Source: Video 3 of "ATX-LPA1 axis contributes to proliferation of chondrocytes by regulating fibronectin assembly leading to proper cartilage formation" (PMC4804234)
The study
ATX is a secreted enzyme that makes the lipid mediator LPA, and LPA1 is one of the receptors for LPA. The authors disturb this signalling in zebrafish, mice and cultured mouse chondrocytes and examine cartilage and chondrocyte behaviour.

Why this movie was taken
It is one of four comparable time-lapse movies of primary chondrocytes isolated from newborn mouse rib cages. Here the cells are LPA1 +/- (heterozygous, used as the control genotype), grown in medium with 10% fetal calf serum plus the LPA1 antagonist Ki16425 (5 µM). The other movies show untreated LPA1 +/- cells, LPA1 -/- cells, and LPA1 +/- cells with an ATX inhibitor. Single panel, phase contrast, 20x objective, no fluorescent marker. Cells were plated 2 days before treatment and filmed for 48 h at 37 °C; the movie was reduced to 1.5 frames per hour (one per 40 min). No clock or scale bar is visible in the frames supplied.

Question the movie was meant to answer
How do chondrocytes behave over 48 h when LPA1 is blocked, including their size, shape, divisions and survival, compared with untreated cells?

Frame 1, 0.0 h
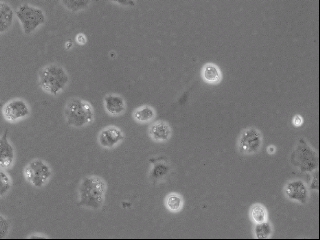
These are primary rib chondrocytes, the cells that build cartilage matrix, taken out of that matrix and left to attach to a dish. Autotaxin turns lysophosphatidylcholine into LPA, which chondrocytes sense through receptors including LPA1. In other cells, LPA1 signals through Gi, Gq and G12/13 to drive proliferation, survival and Rho-dependent actomyosin contraction, and it can influence integrin adhesion and fibronectin assembly. Serum normally supplies both LPA and autotaxin, so Ki16425, which blocks LPA1 and also LPA3, tests what the cells can still do when that input is reduced. These heterozygous cells keep one working LPA1 copy.

At the start the culture is sparse, and most cells sit alone or touch one neighbour. Many are compact and rounded to polygonal, typical of chondrocytes, with granular cytoplasm and bright inclusions that are probably vacuoles or lipid droplets. Adhesion varies: some cells have flattened into thin, low-contrast sheets, while a few remain thick, refractile spheres. Those spheres could be weakly attached, entering mitosis or dying, and one frame cannot separate these. The much smaller bright bodies are probably dead cells or fragments. No division is identifiable yet, and this frame, near the start of treatment, serves as the baseline rather than evidence of a drug effect.

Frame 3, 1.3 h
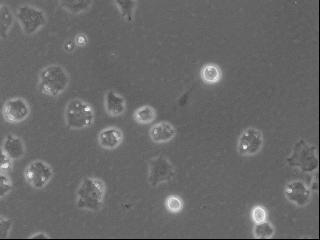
Adhesion and protrusion continue during the first 80 minutes with Ki16425, so the actin machinery still works when LPA1 input is reduced. The low, central cell with a dark core spreads into a thin sheet with a spiky margin, and a compact neighbour pushes out a pointed process. Actin polymerisation and new integrin contacts probably drive both; growth factors and adhesion proteins in the serum could support this without LPA1.

At the edge of the culture, the tailed cell with bright inclusions probably divides. By 0.7 h refractile, touching bodies lie where it was, the lower one carrying the inclusions; by 1.3 h a flat cell almost free of inclusions lies against an inclusion-rich one. That sequence fits cleavage, respreading and unequal sharing of inclusions. Part of the cell is out of view, so a neighbour crawling in is less likely but not excluded.

The three refractile spheres neither divide nor spread, making ordinary mitosis less likely; weak attachment or poor viability fits better. Two tiny bright bodies disappeared by 0.7 h, probably drifting debris. Without the untreated movie, none of this can be credited to the drug.

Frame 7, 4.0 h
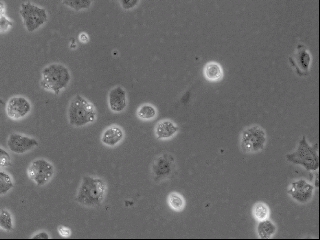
A cropped chondrocyte at the upper-left corner of the culture probably divides, so mitosis may already be going on 4 h into Ki16425. It lies flat against its neighbour through 3.3 h; by 4.0 h two refractile, touching bodies occupy its place, one with short spikes. Respreading of both would exclude death. The inclusion-poor cell I described at 1.3 h also remains best explained by division.

Attached cells keep remodelling their actin edges, and some polarise. That compact, inclusion-poor cell near the culture's left edge becomes a wedge with one pointed end by 2.0 h and holds that shape, probably through lasting adhesion at the tip and contraction behind it; LPA3 is blocked too, so other serum inputs may drive this. At the opposite edge, a flat, elongated cell enters at 3.3 h and moves well inside by 4.0 h. Most other cells stay nearly in place while their inclusions rearrange.

The three refractile spheres remain undivided and unspread, which argues further against normal mitosis, but none visibly breaks up. Small bright bodies that appear for one frame are probably floating debris. The sudden dark spots and finer inclusions at 4.0 h look like a focus change across all cells, so they do not show inclusion loss.

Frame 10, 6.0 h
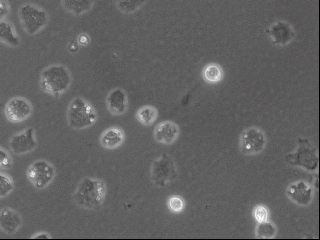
The motile chondrocyte that entered near the culture's edge now turns, so Ki16425 leaves its polarity flexible as well as its crawling. Its thick ruffled front leads inward at 4.7 h and has swung to another side by 5.3 h, after roughly a cell diameter of travel; by 6.0 h it has nearly stopped, with spikes around its margin. Loss of a dominant Rac- and Arp2/3-driven front probably explains the pause.

At the cropped upper-left corner, the pair of refractile bodies of 4.0 h proves to be a completed division. By 4.7 h both have become dark, non-refractile cells that still touch, and one grows a pointed end by 6.0 h. Neither blebs, so these are daughters re-adhering rather than fragments, and LPA1 blockade allows at least this cell to cleave and respread.

The wedge-shaped cell loses its point by 5.3 h and extends another roughly at right angles, so its tip adhesion was less lasting than I proposed. Other compact cells extend and retract points within 40 min, and the low central cell flattens and becomes angular. The three spheres stay unspread; their sharper brightness at 6.0 h accompanies a focus shift and does not show death.

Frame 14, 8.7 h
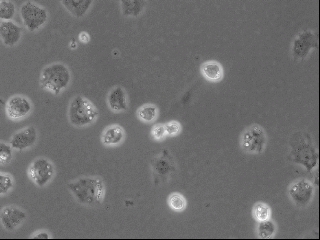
A chondrocyte lying wholly in view now divides, the first I can follow without the field border cutting it off; I number later divisions from this one. The compact cell in the central cluster is still single and round at 8.0 h; by 8.7 h two similar refractile halves, both granular, meet at a deep cleft. Mitotic rounding and most of furrowing therefore fit within one 40-min interval. The furrow is probably driven by spindle-directed Ect2–RhoA and actomyosin, which needs no LPA receptor; serum mitogens may have supported cycle entry. Respreading of both daughters would exclude death with large blebs.

The paused motile cell ruffles again at 6.7 h, travels outward as a crescent by 7.3 h, then slows near the culture's edge, so its pause was temporary. An inclusion-rich cell low in the culture keeps a point from 7.3 h, opposite its inclusions, suggesting sustained polarity. The wedge loses its new point and becomes oval. The three old spheres remain undivided; slight broadening at 8.7 h coincides with refocusing.

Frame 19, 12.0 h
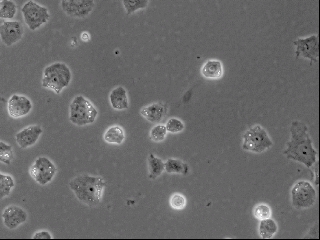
A second chondrocyte completes mitosis and the first division is confirmed, so cells with LPA1 blocked can still divide and re-adhere. The first pair separates into two similar granular daughters that lose refractility and flatten modestly by 10.7 h without blebbing, which argues against death; they stay in contact.

The flat low central cell draws in its thin margin by 10.7 h and is two halves by 11.3 h. At 12.0 h the daughters have elongated apart, with dark ruffles at their outer ends and a narrow junction that is probably a midbody bridge. No full rounding is seen; it may have fallen between frames, or the cell may have divided while still well spread. Outward ruffling probably pulls the daughters apart and helps abscission.

The compact neighbour above the first pair spreads into a ruffling wedge. The isolated refractile sphere becomes angular from about 10.7 h, so it is probably adhering, and my earlier suggestion of poor viability now looks doubtful for that cell. The other two remain round.

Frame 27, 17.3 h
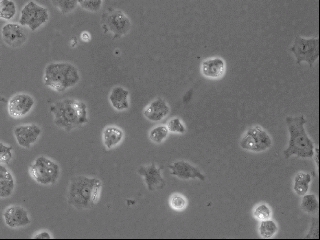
A third chondrocyte divides, so mitosis under LPA1 blockade is not confined to one or two exceptional cells. The large granular cell near the outer culture edge is still single at 14.7 h and becomes two refractile, touching bodies by 15.3 h. By 16.7 h both have lost that refractility: one keeps most of the bright inclusions, while the other is darker and nearly free of them, as in the probable division of 0.7–1.3 h. Inclusions are probably partitioned passively, by wherever they lie when the furrow forms. A cropped cell at the upper border is spread at 15.3 h, refractile at 16.0 h and two flat touching cells by 16.7 h, another division cut by the border.

The second pair stays joined at 12.7 h and is clearly apart by 14.7 h, consistent with abscission. Its daughters then flatten, one star-shaped and one elongated. An inclusion-rich neighbour spreads into a ruffling sheet from 14.0 h, its inclusions gathered to one side.

Of the two spheres that were still round, the isolated one stays so, but the one resting against a neighbour breaks its smooth outline at 14.0 h and is pointed at 16.0 h. It is probably beginning to adhere. No cell visibly dies.

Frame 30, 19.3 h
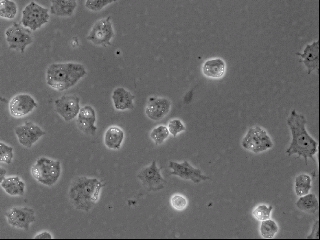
A fourth chondrocyte divides, so Ki16425 still permits repeated mitosis and allows cells to drop and rebuild adhesion quickly. The inclusion-rich ruffling cell is flat at 17.3 h and two refractile spheres by 18.0 h, with inclusions in both. It therefore rounds up and cleaves within 40 min, probably by loosening focal adhesions and stiffening its actomyosin cortex. The daughters have already flattened by 18.7 h and still touch at 19.3 h, one with a ruffled point. A large cropped cell at the left border becomes a smaller refractile cell at 18.0 h, then respreads beside another body: probably a further division. The sphere resting against a neighbour pushes out a dark edge at 19.3 h, so it too is gaining adhesion.

Near the upper border, a chondrocyte extends toward a small bright body, probably a dead cell or fragment, and by 18.7 h the body has left its old place and sits against the cell, beside a separate ring that is probably the nucleus. By 19.3 h the body is no longer outside and a bright ring lies within the cell's outline. The cell has therefore probably captured the body; phase contrast cannot show whether it was engulfed or only carried on the surface.

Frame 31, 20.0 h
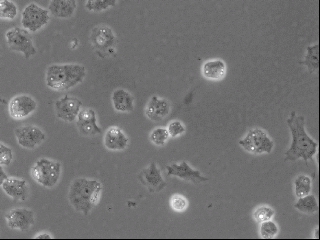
The thin chondrocyte near the upper border migrates inward, toward a small dark particle, and this is its second such contact. At 19.3 h the particle lies beyond the cell's spiky margin, in the place it has held for hours. By 20.0 h the cell has advanced, become a broad sheet and brought its edge over or under the particle, which now lies within its outline and clearly shifted toward the cell body. Arp2/3-driven lamellipodial extension followed by rearward actin flow could draw it in, but phase contrast cannot show whether it has been swallowed or only stuck to the surface. The bright central ring travels with the cell, so it is inside it or firmly attached; since the nucleus lay beside it at 18.7 h, the captured body is the likelier identity.

Elsewhere, several chondrocytes swap or lose points, while an oval, inclusion-rich cell in the middle of the culture spreads and turns angular. The sphere resting against a neighbour is dimmer, with a dark rim on its free side, as expected if it is flattening there. Protrusion therefore stays active but short-lived after 20 h of Ki16425. No new division or death appears.

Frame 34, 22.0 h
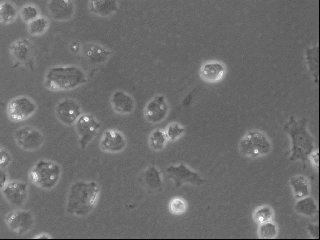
A fifth chondrocyte clearly divides, so cells still enter mitosis and cleave after nearly 22 h of Ki16425. The granular, spiky cell near the upper-left corner is single through 21.3 h, when its outline looks smoother; by 22.0 h two smaller, similar-sized bodies touch in its place, both granular. Rounding and furrowing therefore again fit within about 40 min. Both bodies are intact and without blebs, which fits daughters rather than fragments, although respreading is not yet visible.

The motile cell near the upper border reverses its polarity: by 20.7 h a dark ruffled edge faces a small bright body, and by 21.3 h the cell lies close beside it. The body remains separate at 22.0 h, so this approach has not so far ended in engulfment, and the cell now points the opposite way. Its dark particle fades beneath or within it from 20.7 h; uptake, covering or refocusing could explain that.

A paired inclusion-rich cell also swaps its point, probably by shifting Rac activity. Only the isolated round sphere is unchanged: the one against a neighbour has lost much of its refractility and shows dark, thinner cytoplasm, so it is slowly attaching.

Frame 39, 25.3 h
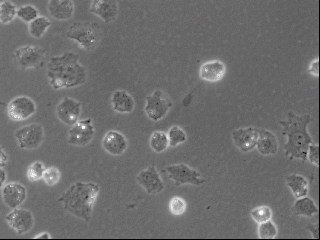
Two more chondrocytes divide, the sixth and seventh clear divisions, so mitosis continues a full day into Ki16425 treatment. The large granular cell near the outer edge is single at 22.7 h and two touching bodies at 23.3 h; both have flattened by 24.0 h and stay in contact. The inclusion-rich cell near the opposite border is still spread at 24.7 h and two refractile bodies at 25.3 h. In both pairs one daughter holds more of the bright inclusions, supporting passive partitioning. The fifth division's daughters turn angular and flatten by 23.3 h, confirming respreading.

The motile cell near the upper border touches its small bright body with a ruffled tip at 22.7 h, and by 23.3 h the body is no longer separate, so capture is possible, though sticking or drift could explain this too. The dark particle it covered at 20.0 h is exposed again by 22.7 h, in almost the same spot, so the cell had passed over it and moved it without keeping it. It sends a point back to that particle at 24.0 h. The large inclusion-rich cell below it spreads into a ragged sheet, probably through renewed Arp2/3-driven protrusion. No death is evident.

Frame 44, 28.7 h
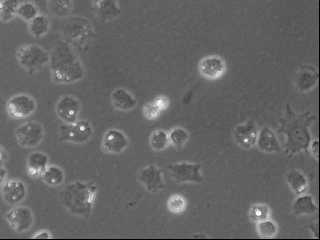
An eighth chondrocyte appears to divide, so Ki16425 still permits mitotic entry and cleavage after more than 28 h. The cell above the first division's daughters is flat through 28.0 h, with a point toward its neighbour; by 28.7 h two refractile, granular bodies touch in its place. Rounding, withdrawal of the point and furrowing again fit within 40 min. Neither body shows obvious blebs, but one is brighter and respreading is still needed to exclude death.

The seventh pair loses its refractility by 26.0 h and then flattens, which confirms that division. Both daughters carry inclusions, one more than the other.

At the outer border, a cropped refractile cell gives way to a flat, spiky one by 26.0 h, which is well inside by 28.7 h, so crawling also persists. The isolated sphere that had become angular grows a point at 26.0 h and has withdrawn it by 28.0 h. Its outline is smooth again, but it does not regain its original brightness and a central nucleus-like spot remains, so it has lost one protrusion rather than rounded up for mitosis. Points on inclusion-rich cells still form and retract within one to two hours.

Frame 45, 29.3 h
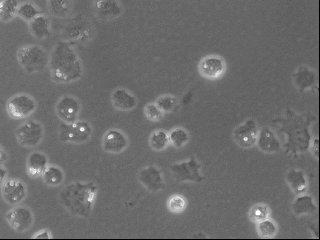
The eighth division is now confirmed: both daughters survive cleavage and re-adhere, so chondrocytes under Ki16425 still complete this step after 29 h. The two refractile bodies of 28.7 h have become darker, granular cells without blebs, still touching, which argues against the death I left open. The daughter that was brighter has flattened into the broader cell, while its sister stays smaller and rounder. Its earlier brightness therefore probably reflected height, and the difference now lies in how fast each rebuilds integrin contacts and lets its mitotic cortex relax.

The isolated, once angular sphere is smooth-edged and has not cleaved. It now covers roughly 45% more area than at 0 h and is less refractile, so it is a viable cell that has partly flattened, held by weak adhesion.

Among the second division's daughters, the star-shaped cell loses most of its spikes while the elongated one ruffles into new points. The spiky cell near the outer border broadens, so edge remodelling continues. No new division or death appears.

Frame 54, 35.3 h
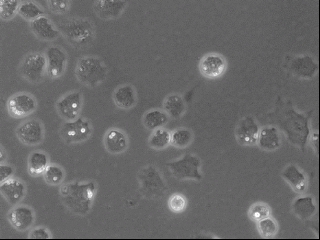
A ninth chondrocyte divides, so cells still complete mitosis beyond 30 h of Ki16425. The large inclusion-bearing cell at the upper inner side of the culture is flat at 29.3 h and drawn in to a compact oval at 30.0 h; by 30.7 h two refractile halves touch, and both lose refractility by 31.3 h. Here the rounding is caught before the furrow. The daughter that receives most of the bright inclusions stays compact beside an older neighbour, while its inclusion-poor sister broadens and is clearly apart by 33.3 h. Abscission has therefore probably finished, helped by the sister's crawling and new adhesions.

The eighth pair's smaller daughter flattens to nearly its sister's size, supporting my view that they differed only in the speed of respreading. The isolated, once angular sphere stays undivided with a central ring that looks like an intact nucleus, so it is probably an interphase cell that adheres weakly rather than one arrested in mitosis. Other cells keep forming and withdrawing spikes until 34.7 h; the smoother margins at 35.3 h accompany refocusing. No cell visibly breaks up.

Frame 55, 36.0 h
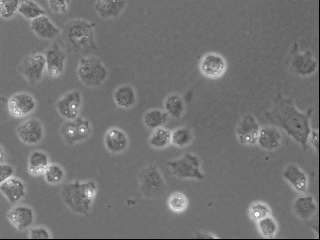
The chondrocytes mostly hold position and shape over these 40 minutes, with no new division or death, so 36 h of Ki16425 has left the culture attached and viable-looking. Spiky margins and fine granules are visible again in many cells at once. This supports my reading that the smooth edges at 35.3 h were a focus effect rather than a pause in protrusion.

One change probably exceeds focus: the flat cell near the upper outer border now carries a thin process pointing away from its body, probably a newly extended, actin-based protrusion or a tail left by retraction. Below it, the largest spread cell shows several tapered points and a central nucleus with a dark nucleolus. It therefore keeps broad adhesions without normal LPA1 input, probably through integrins engaging serum proteins.

The isolated, once angular sphere stays smooth and uncleaved, 8 h after withdrawing its point, with its nucleus-like ring visible, consistent with weak adhesion in a cell that is not in mitosis.

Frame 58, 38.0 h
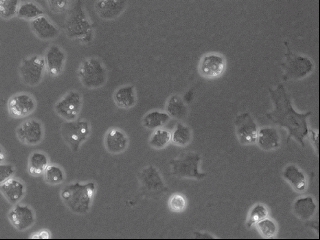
A chondrocyte cut by the lower border probably divides, so cells may still enter mitosis and cleave at 38 h of Ki16425. This cell is flat and granular through 37.3 h; by 38.0 h two touching refractile bodies lie at its place. Rounding and furrowing within 40 min would match earlier divisions, but much of the cell is out of view, so blebbing or death remains possible until daughters respread.

The motile cell near the upper border elongates toward that border by 38.0 h, with ruffles and bright granules at its rear. Its bright central body is no longer distinct; it may have shifted rearward, or been hidden by the focus change that enlarges inclusions in many cells.

The outer cell's thin process, new at 36.0 h, is gone by 36.7 h, so it was a transient protrusion; longer inner processes follow by 38.0 h. Two inclusion-bearing cells also grow points, probably from local actin assembly. The isolated, once angular sphere still has not cleaved.

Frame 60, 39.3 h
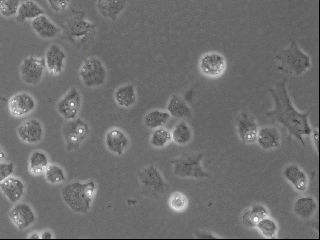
The lower-border division now looks completed: both bodies lose refractility from 38.7 h and are small, dark and granular by 39.3 h, without obvious blebs, meeting at a clean boundary. That fits daughters relaxing their mitotic cortex and re-adhering, as in earlier pairs, although they remain cropped and their spreading cannot be judged.

The motile cell near the upper border gives up its elongated shape and spreads into a thin, spiky sheet. Its central bright body is visible again, so its absence at 38.0 h was probably optical. The outer cell loses its inner process and smooth outer edge and becomes star-shaped. One of the paired cells low in the culture, which began as a refractile sphere, pushes out a broad lobe, so it has at last gained firm adhesion. Rac- and Arp2/3-driven protrusion thus probably still redirects within 40–80 min under Ki16425.

The bright round body seen beside the inclusions of the large inclusion-rich cell at 38.0 h is absent before and after, so it was probably floating debris passing over, not an inclusion lost by the cell. The isolated, once angular sphere remains uncleaved.

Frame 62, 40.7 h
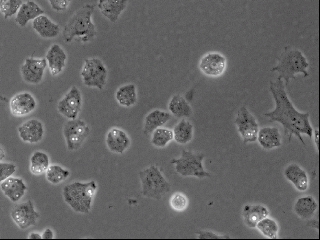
The chondrocytes keep redirecting their protrusions after 40 h of Ki16425, with no new division or breakup. The motile cell near the upper border lengthens toward that border by 40.0 h and widens into a tapered sheet by 40.7 h, with a ruffle and bright granules at its opposite end. The outer star-shaped cell withdraws its tall point by 40.0 h and sends processes toward its large spread neighbour, so branched actin assembly has probably moved to another side.

Low in the culture, a rounded inclusion-rich cell flattens on one side into a ragged margin by 40.7 h, and one of the paired cells above grows a thick, dark-tipped point. The former sphere beside its neighbour is now broad, dark and thin on its free side. The dark spots and crisper edges in many cells at 40.7 h accompany refocusing.

The cropped pair at the lower border stays intact and dark, and one cell widens by 40.7 h. This supports a completed division, although too little of either cell is in view to compare its spreading with earlier pairs. The isolated, once angular sphere remains uncleaved.

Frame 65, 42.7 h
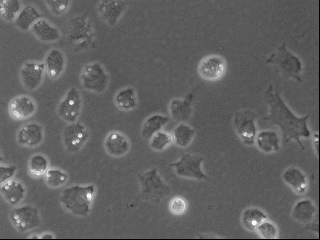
The chondrocytes keep building and withdrawing protrusions after 42 h of Ki16425, with no new division or breakup. The star-shaped outer cell draws in part of its margin by 41.3 h, throws out several long, dark-tipped spikes away from its large neighbour by 42.0 h, and has mostly lost them by 42.7 h. Such brief spikes are probably filopodia or retraction fibres. Low in the culture, one of the paired cells has withdrawn its thick point by 42.0 h, while the large inclusion-rich cell shows a dark ruffle at that time only. In the central cluster, a daughter of the eighth division spreads onto the pointed dark patch beside it. That patch has stayed almost in place since 0 h, long before this cell existed, so it is probably material stuck to the dish, which the cell may now use as a foothold.

The isolated, once angular sphere stays uncleaved, and its central nucleus-like ring, seen on and off since 12 h, is clear at 41.3–42.0 h. Its nuclear envelope is therefore probably intact, and weak adhesion explains its shape better than mitotic arrest.

Smoother margins and enlarged inclusions at 42.7 h reflect refocusing. Both cropped daughters at the lower border remain intact.

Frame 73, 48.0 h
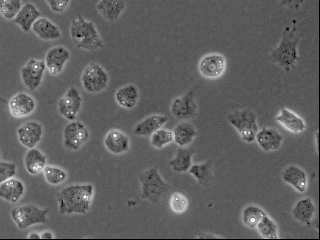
Another chondrocyte divides, the tenth clear division of a cell wholly in view, so the machinery for mitosis and re-adhesion still works after 43 h of Ki16425. The flat, pointed cell below the central cluster becomes two refractile halves by 43.3 h; by 44.7 h both are dark and spiky, joined by a narrow neck, probably a midbody bridge. They spread but still touch at 48.0 h. The parent can be followed frame by frame as a daughter of the second division (11.3 h), so one cell has run a full cycle of about 32 h entirely under blockade.

The largest spread cell loses its tall points by 47.3 h, then contracts into a compact refractile spindle by 48.0 h. This probably marks mitotic entry: in the untreated movie a flat cell took the same spindle shape one frame before cleaving. Detachment or early death remains possible because the movie ends here.

The isolated, once angular sphere shows its nucleus-like ring again and now covers about 60% more area than at 0 h, so it is a growing, weakly spread cell, not one arrested in mitosis. Both cropped daughters at the lower border are still intact ten hours after cleavage. No cell clearly dies.

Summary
Rib chondrocytes outside their matrix depend on integrin adhesion, actomyosin contraction and serum mitogens. LPA normally adds to these through LPA1 and its G proteins; Ki16425 blocks LPA1 and also LPA3. Under this block the cells remained active for 48 h. From the first 80 minutes they spread, formed spikes and ruffles and switched polarity, and a few crawled, while most stayed near their starting place.

Ten divisions of cells wholly in view began to show at 8.7, 11.3, 15.3, 18.0, 22.0, 23.3, 25.3, 28.7, 30.7 and 43.3 h. Cells cut by the border divided at 4.0, 16.0 and 38.0 h, and probably at 0.7 and 18.0 h. The 43.3 h mother was itself born at 11.3 h, so one full cycle of about 32 h ran under blockade. Rounding and furrowing often fit within 40 min, and daughters usually re-adhered within 40–80 min. RhoA-driven cleavage evidently needs little LPA1 input.

Three cells began as refractile spheres. One stayed round. One became angular from about 10 h, showed an intact-looking nucleus and covered about 60% more area by 48 h. The third, against a neighbour, loosened its outline from 14–16 h, lost refractility by about 21 h and was well spread by 40 h. Spheres here were mostly slow adherers, not dying cells. No cell clearly died.

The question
With LPA1 blocked, chondrocytes survive, divide and remodel their edges. Most remain compact and granular, with short spikes or points; a few become large, thin sheets (25.3, 36.0 and 48.0 h). Daughters are smaller than their parents at first, and I see no uniform change in size. Divisions are best seen at 8.7–12.0, 18.0–18.7, 25.3 and 43.3–44.7 h.

The untreated movie shows the same mitotic sequence and also no clear cell death. By my count its field goes from about 33 to 59 cells, against about 26 to 42 here, and covered area rises about 1.8-fold in both. The clearest difference is late: after 30.7 h, eight cells wholly in view divide without the drug, but only one here, plus one cropped. Untreated cells also look flatter and more angular at the end. This fits slower proliferation under blockade, but one small field per condition, unequal starting density and a coarse count cannot prove it. Serum variation, incomplete inhibition and LPA3 blockade also limit what can be assigned to LPA1.

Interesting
First, sister cells often inherited unequal shares of bright inclusions (0.7–1.3, 15.3–16.7, 23.3–25.3 and 30.7–33.3 h). I am fairly confident of the pattern but not of their identity. Passive partitioning is likely, and could make sisters differ metabolically. Lipid and lysosome dyes with lineage tracking would test this.

Second, several sister pairs stayed adjacent; the first, formed by 8.7 h, still touches at 48.0 h. I am confident of the contact in this pair. It could reflect low motility or cadherin adhesion, and recalls the clonal groups of cartilage. Measuring sister distance across the four conditions, with and without N-cadherin blockade, would distinguish these; a blocker effect is only a guess.

Third, the motile upper cell captured a bright body by 19.3 h, which then travelled with it as a ring, and a second one ceased to be separate by 23.3 h. It also covered a dark particle at 20.0 h, but left it behind by 22.7 h, so contact does not always mean uptake. It may clear debris by engulfment; confidence is moderate for the first body and low for the second. pH-sensitive labelled debris and confocal imaging would decide.

